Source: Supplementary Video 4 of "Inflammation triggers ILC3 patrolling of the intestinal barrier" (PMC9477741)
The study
The authors use intravital two-photon microscopy of the small intestine (terminal ileum) in anaesthetised mice to follow ILC3s, and test how inflammation, T cells, microbiota and chemokines affect their behaviour.

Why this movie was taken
It is the flagellin-treated condition, to be compared with untreated mice of the same genotype. An Ncr1-GFP Il22-TdT reporter mouse was imaged in the ileum villi 5 h after intravenous bacterial flagellin (5 µg). Green: Ncr1-GFP (group 1 ILCs and NKp46+ ILC3s). Red: Il22-TdT (cells expressing Il22). Cells with both are taken as Il22-expressing NKp46+ ILC3s. Blue: Hoechst (nuclei). A title card comes first; then the wide field is on the left, with a white square enlarged in the inset at right. Frames are 2D projections of a Z-stack (typically 40–60 µm deep, 7 µm steps, one stack per 60 s). A clock is printed at lower right, starting at 00:00. Scale bar 50 µm.

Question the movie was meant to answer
How do cells carrying both reporters behave in the villi 5 h after flagellin, and do they change position over time?

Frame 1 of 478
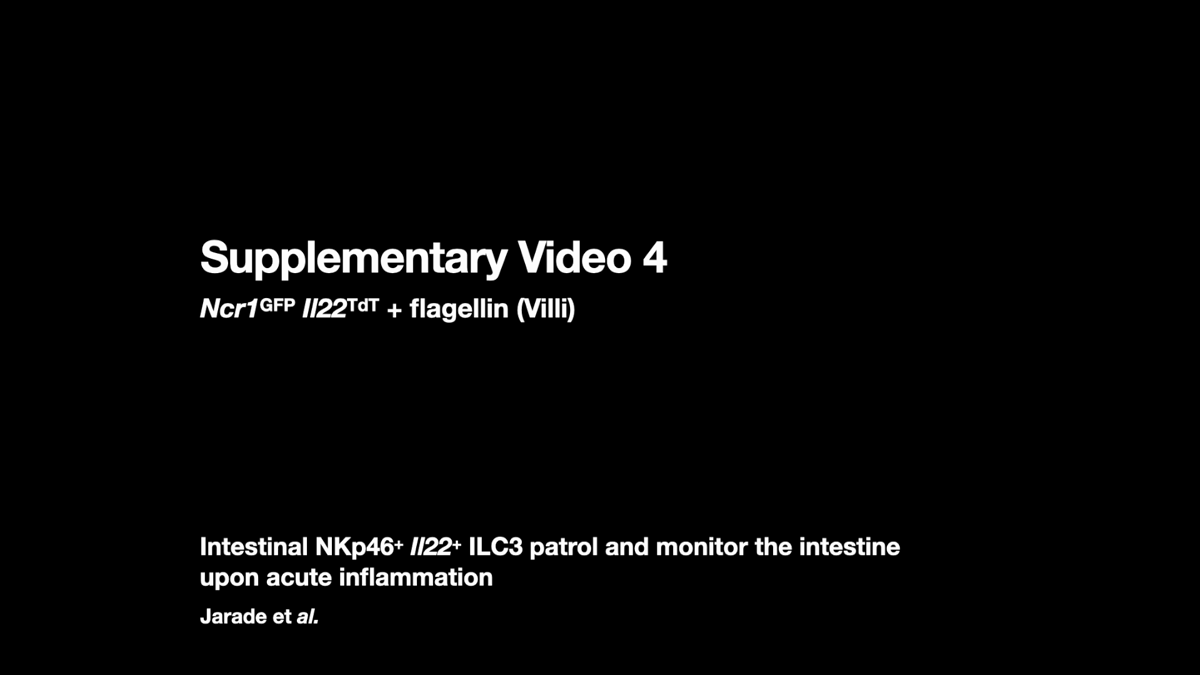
The system is the villus of the terminal ileum, where a single layer of epithelium covers a lamina propria core of capillaries, a lacteal, stroma and immune cells. NKp46+ ILC3s are among the lymphocytes in that core. They lack antigen receptors and respond instead to cytokines such as IL-23 and IL-1β from neighbouring myeloid cells. From other work, flagellin triggers TLR5 on intestinal dendritic cells, which release IL-23, and ILC3s then make IL-22 within hours. IL-22 acts on epithelial cells through STAT3, raising antimicrobial proteins such as RegIIIγ and supporting barrier repair.

Five hours after flagellin, this response should be well under way. Ncr1-GFP alone would mark group 1 ILCs or NKp46+ ILC3s not reporting Il22, while Il22-TdT alone could mark T cells or NKp46-negative ILC3s. Only cells with both are read as Il22-expressing NKp46+ ILC3s. TdT reports Il22 expression, not secreted cytokine, and stable reporter protein may outlast transcription. The test is whether these cells hold their place or travel through the villus.

This frame shows only the title card, so the tissue's state cannot yet be judged. Its word "patrol" is the authors' conclusion, which the movie still has to support.

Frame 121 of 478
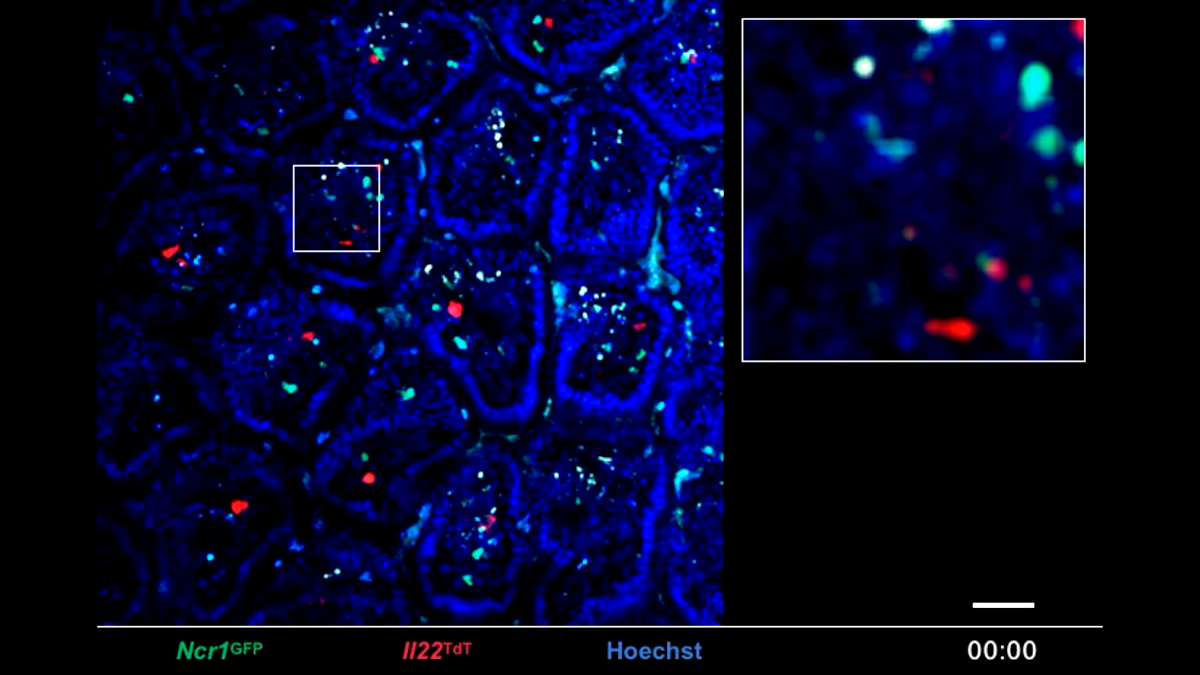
Five hours after flagellin, a sparse minority of cells in the villi report Il22. The villi are cut across: closely packed epithelial nuclei form each rim, and most reporter-positive cells lie in the lamina propria core. Many villi show only one or a few Il22-TdT cells, close enough to the epithelium for secreted IL-22 to reach its receptors over a short distance.

Ncr1-GFP cells are also scattered through the cores, but most of the brightest Il22-TdT cells show little obvious GFP. They could be NKp46-negative ILC3s, T cells, or double-positive cells whose GFP is masked by strong TdT. In the enlarged villus, one small cell has GFP directly beside TdT, a possible double-positive cell or two touching cells, while a TdT-bright cell nearby is elongated, a shape compatible with crawling.

The clustered spots bright in every channel are probably autofluorescent granules in macrophages, and the material between villi is probably luminal mucus or debris. This is time zero, so motility is still untested.

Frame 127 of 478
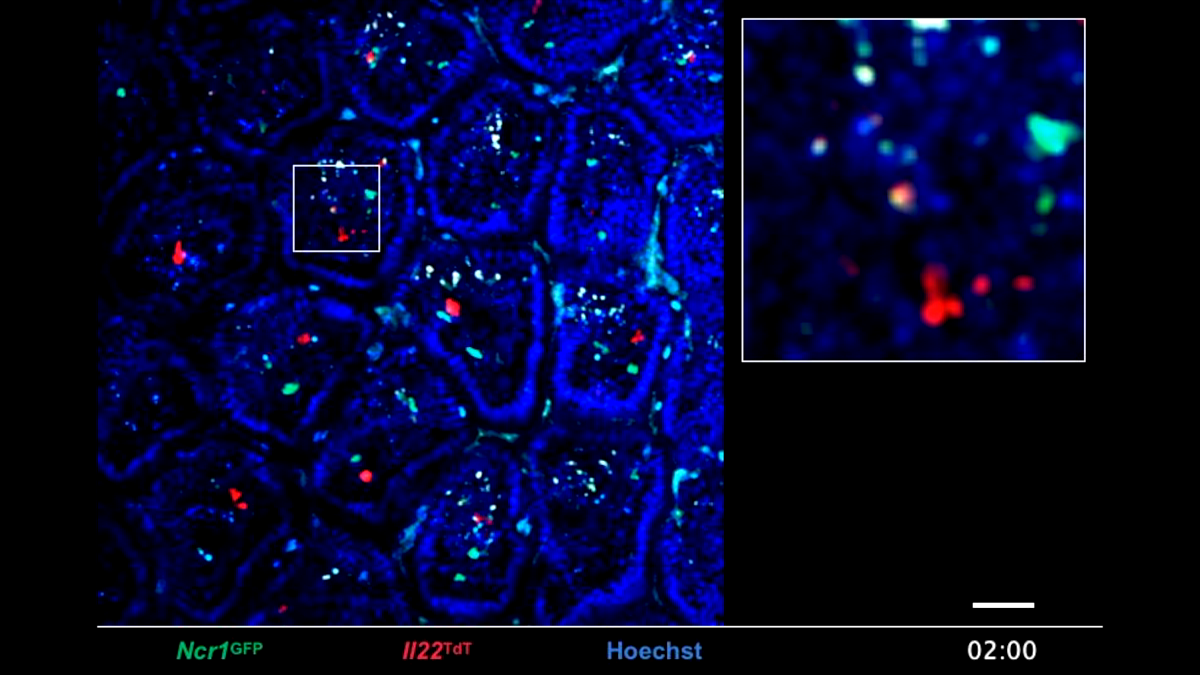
Il22-TdT cells are remodelling their shape from minute to minute, while most stay within a few micrometres of where they began. In the enlarged villus, the brightest cell goes from elongated to compact to three-lobed, and its body shifts by less than about a cell length. Elsewhere, one TdT cell changes its long axis and another splits into two lobes, while a few remain rounded. The epithelial rims and probable macrophage granules hold position, so tissue drift alone does not explain this. Actin-driven amoeboid probing of the lamina propria is the likely cause, although two minutes cannot separate local probing from the start of travel.

Nearby Ncr1-GFP cells also elongate and seem to move, but they lie too close together to track with certainty.

The earlier double-positive candidate now looks doubtful, since its TdT spot persists without clear GFP beside it. A new small spot carrying both signals may be a cell entering the imaged depth, or autofluorescence.

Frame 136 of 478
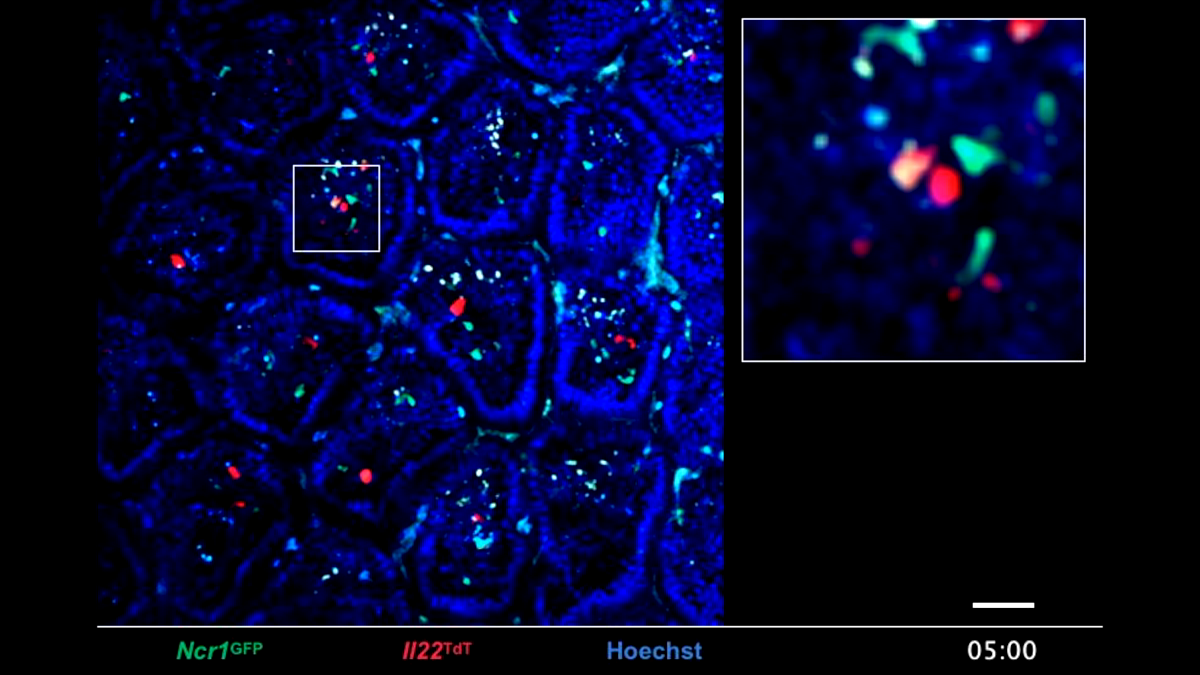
Local probing has turned into travel for at least one Il22-TdT cell in the enlarged villus. Its three-lobed body draws into a single elongated form, advances mostly between minutes 2 and 3, slows, then moves again and rounds up, covering roughly 20 µm in three minutes. The surrounding epithelium stays in register, so this is probably active amoeboid crawling through the lamina propria.

The small spot carrying both signals stays put until minute 4, then appears as a cell-sized, GFP- and TdT-positive body beside that TdT cell. An Il22-expressing NKp46+ ILC3 moving into the imaged depth is now more likely than autofluorescence, although a granule overlapping a TdT cell could look similar. An Ncr1-GFP cell also comes close, but projection through depth cannot establish contact or signalling.

Motility is uneven: a rounded TdT cell in another villus barely moves. The TdT cell I described as splitting into two lobes is probably two cells, since the bodies are now well separated.

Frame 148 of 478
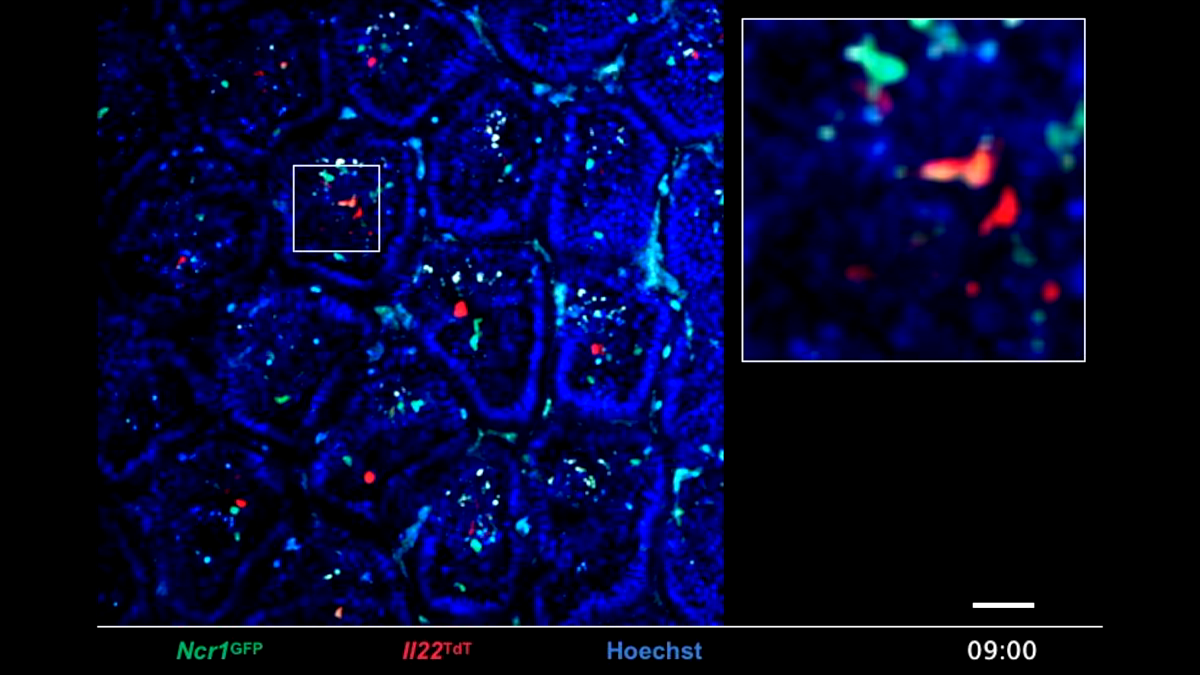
The likely Il22-expressing NKp46+ ILC3 has changed from reshaping in place to moving. From minute 5 to 7 its body draws out without clear net travel; by minute 9 it has advanced roughly 10 µm, with GFP concentrated at its rear at minute 8. Such reshaping makes a static macrophage granule much less likely and fits amoeboid crawling, probably driven by actin and myosin squeezing the cell through the stroma. A TdT cell touching or overlapping it at minute 6 is no longer separate at minutes 7 and 8, so part of the elongation could be two superimposed cells. The TdT cell beside it at minute 9 may be the same one or a newcomer.

Ncr1-GFP cells travel too: one crosses the core at roughly 8 µm per minute, apparently leaving the enlarged area. Meanwhile, two rounded TdT cells in other villi barely move, so Il22 reporter expression alone does not predict motility. Local travel within one villus is supported, but sustained patrolling needs longer tracks and the untreated comparison.

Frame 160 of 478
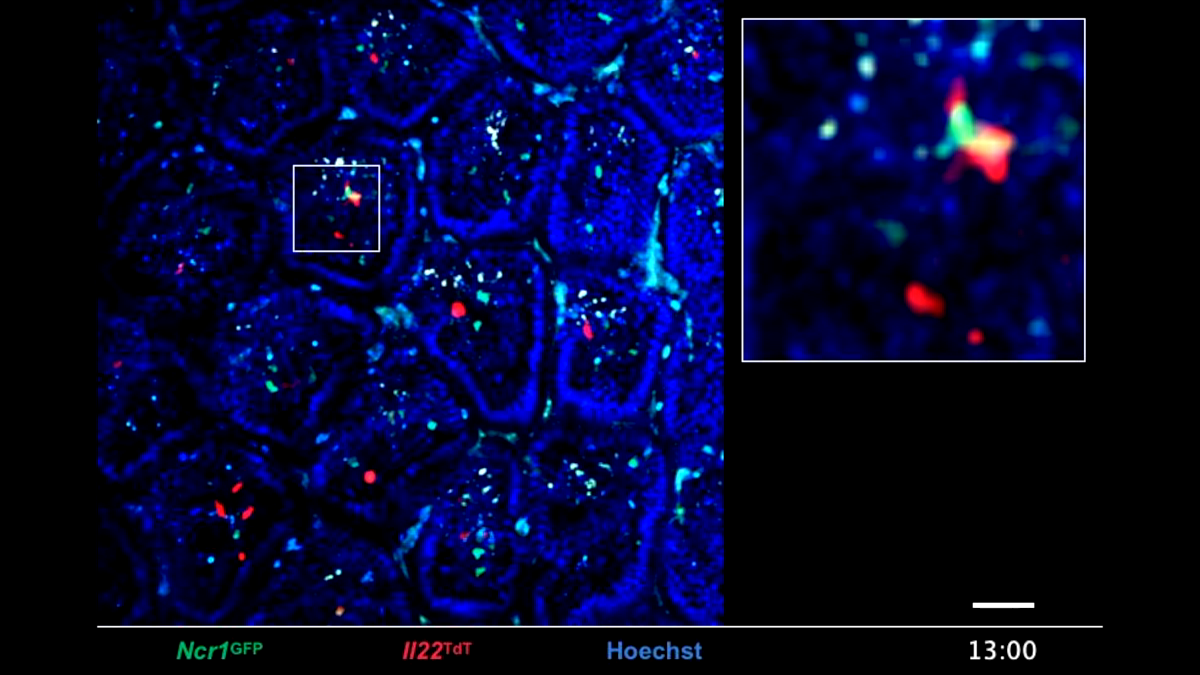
Cells are now crossing one another's paths within the villus core. The double-positive candidate shortens and moves roughly 8 µm by minute 11, then largely holds its place. An Ncr1-GFP cell and another Il22-TdT cell converge on it, the TdT cell at about 10 µm per minute, and by minute 13 the three signals overlap. Shared stromal paths, a local chemokine cue or chance could each explain this, and projection through depth cannot prove contact. The overlap also makes GFP at this spot a poorer guide to which cell is double-positive.

The neighbouring TdT cell probably crawls the other way, fast until minute 11 and then slower, ending about 25 µm from its start. It leaves behind a GFP spot it adjoined at minute 11, so that GFP probably belongs to a different cell.

In another villus, one or two TdT cells become about four, more plausibly arrivals from other depths than division. Two rounded TdT cells elsewhere still barely move.

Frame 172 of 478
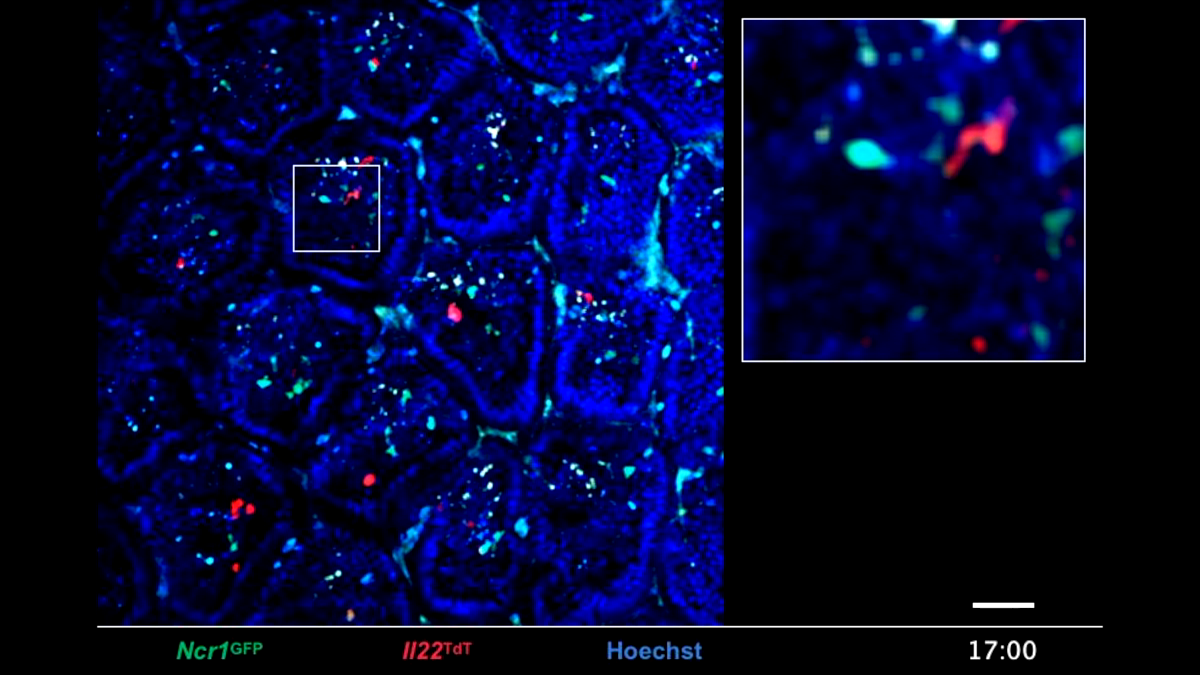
The clustered cells in the enlarged villus part again, so the encounter was brief. By minute 14 the bright Ncr1-GFP cell has pulled away roughly 10 µm; it then lengthens, crawls about 5 µm per minute and slows by minute 17. It carries no visible TdT, so it is a group 1 ILC or an NKp46+ ILC3 not reporting Il22. After it leaves, the neighbouring TdT cell still carries GFP through minute 16, which strengthens its identity as double-positive. That cell mostly reshapes in place, and by minute 17 its GFP is no longer evident, so depth shifts or two superimposed cells remain possible.

A TdT cell appears farther along the core at minute 15, probably the partner that had converged. The other TdT crawler becomes two-lobed, then fragmented and lost, more plausibly by leaving the imaged depth than by dying. In another villus, separate TdT cells draw into a tight group, while the rounded cell nearby still barely moves.

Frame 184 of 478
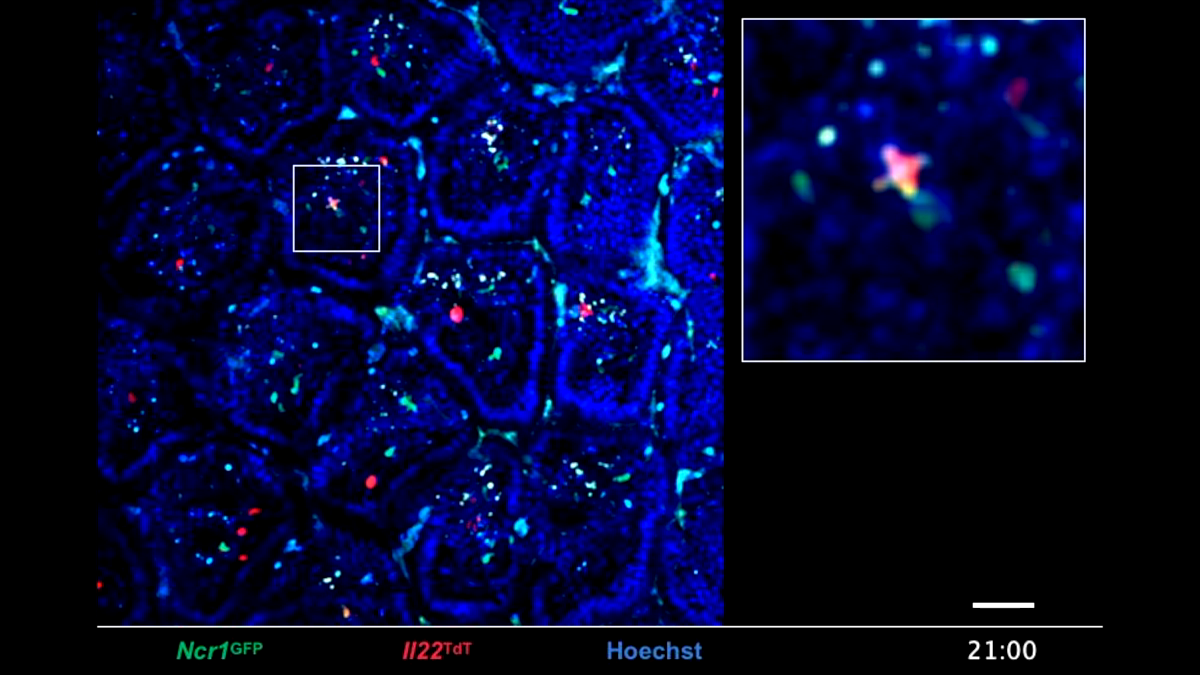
The likely Il22-expressing NKp46+ ILC3 switches from reshaping in place to crawling deeper into the villus core, then pauses to probe. It straightens by minute 18, shortens, and travels roughly 15–18 µm at about 4–6 µm per minute through minute 20. By minute 21 it slows and extends several short protrusions. This fits amoeboid migration, in which one dominant front probably gives way to competing actin-rich protrusions as the cell samples its surroundings.

Its GFP, not evident at minute 17, overlaps the moving TdT body at minutes 19 and 20, then weakens. That supports double-positive identity, but a GFP-bright body adjoins its leading end at minute 18 and a dimmer, branched Ncr1-GFP cell lies beside it afterwards, so superimposed cells remain possible.

In the other villus, the tight TdT group separates into spaced cells by minute 21, so that gathering was also brief. The rounded TdT cells elsewhere still barely move, so motility remains uneven.

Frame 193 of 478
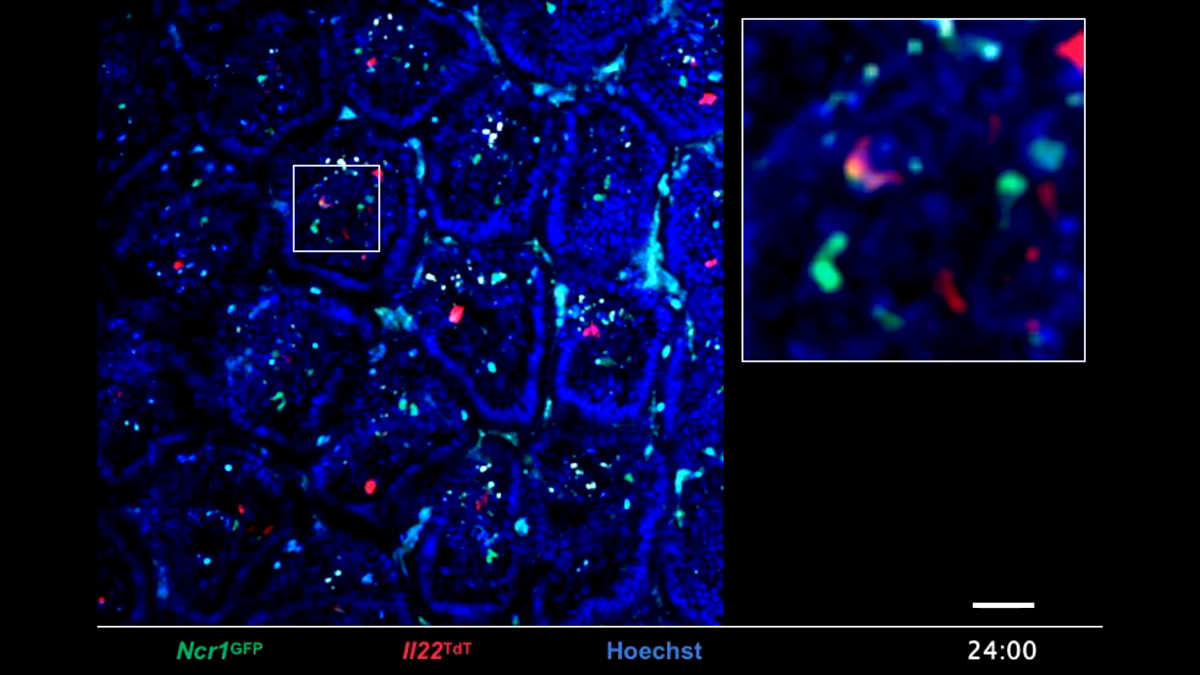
The likely Il22-expressing NKp46+ ILC3 ends its probing by contracting, then moves again. It withdraws its short arms by minute 22 and stays compact and nearly in place through minute 23. By minute 24 it is a two-armed crescent about 8 µm away, having turned back from its earlier course. GFP and TdT overlap strongly at minutes 22 and 23 with no separate GFP cell beside it, the best support yet for double-positive identity. A small TdT body at minute 23 lies where the crescent forms; it could be a leading protrusion or a second cell, so the step is not certain.

Other lymphocytes enter the same core. A TdT cell without evident GFP advances about 11 µm in the last minute, while an Ncr1-GFP cell moves roughly 6 µm, trailing a tail that resembles a contractile uropod.

In another villus, a TdT cell drifts about 15 µm from the probable macrophage granules, while two rounded TdT cells still barely move.

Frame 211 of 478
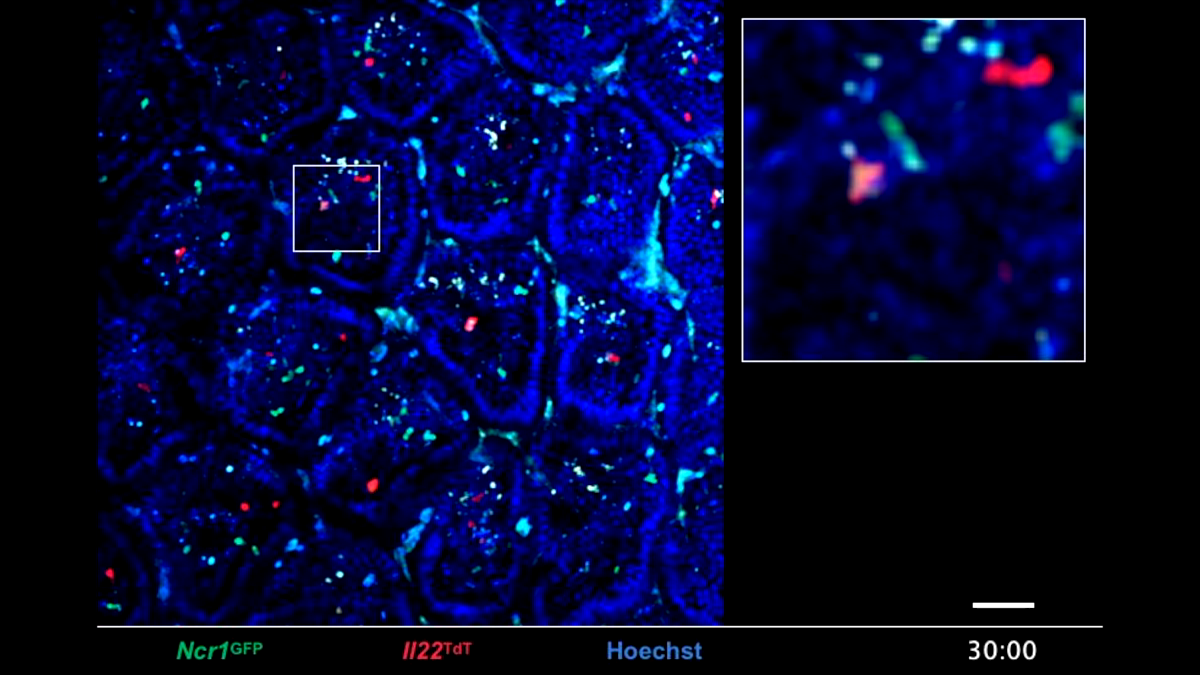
The likely Il22-expressing NKp46+ ILC3 stays locally anchored while continuing to probe. Through minute 30 its body ends within about 3 µm of its minute-24 position, as it goes from crescent to compact, puts out a short arm, briefly forks at minute 29 and rounds up again. GFP and TdT stay together through these shape changes, mostly with no GFP cell alongside, making chance superposition much less likely. Retention by adhesion or local cues could explain this pause, but neither is visible.

Its neighbours behave differently. A bright Ncr1-GFP cell crawls roughly 30 µm toward the villus edge, at about 5 µm per minute. A TdT cell advances about 10 µm, then 5 µm, toward the pausing cell and is lost by minute 27, probably into another depth. A larger TdT cell overlaps GFP at minute 26 but lacks evident GFP once separate, so it is not a secure double-positive; by minute 30 it is elongated near the probable macrophage granules.

One rounded TdT cell in another villus remains almost fixed, but a second, nearly still for 26 minutes, shifts about 11 µm between minutes 26 and 29 while becoming more compact, and a GFP-bright core appears in it from minute 28. It may be another double-positive cell whose GFP had lain too deep to show, or a TdT cell overlapping a GFP cell or autofluorescent material.

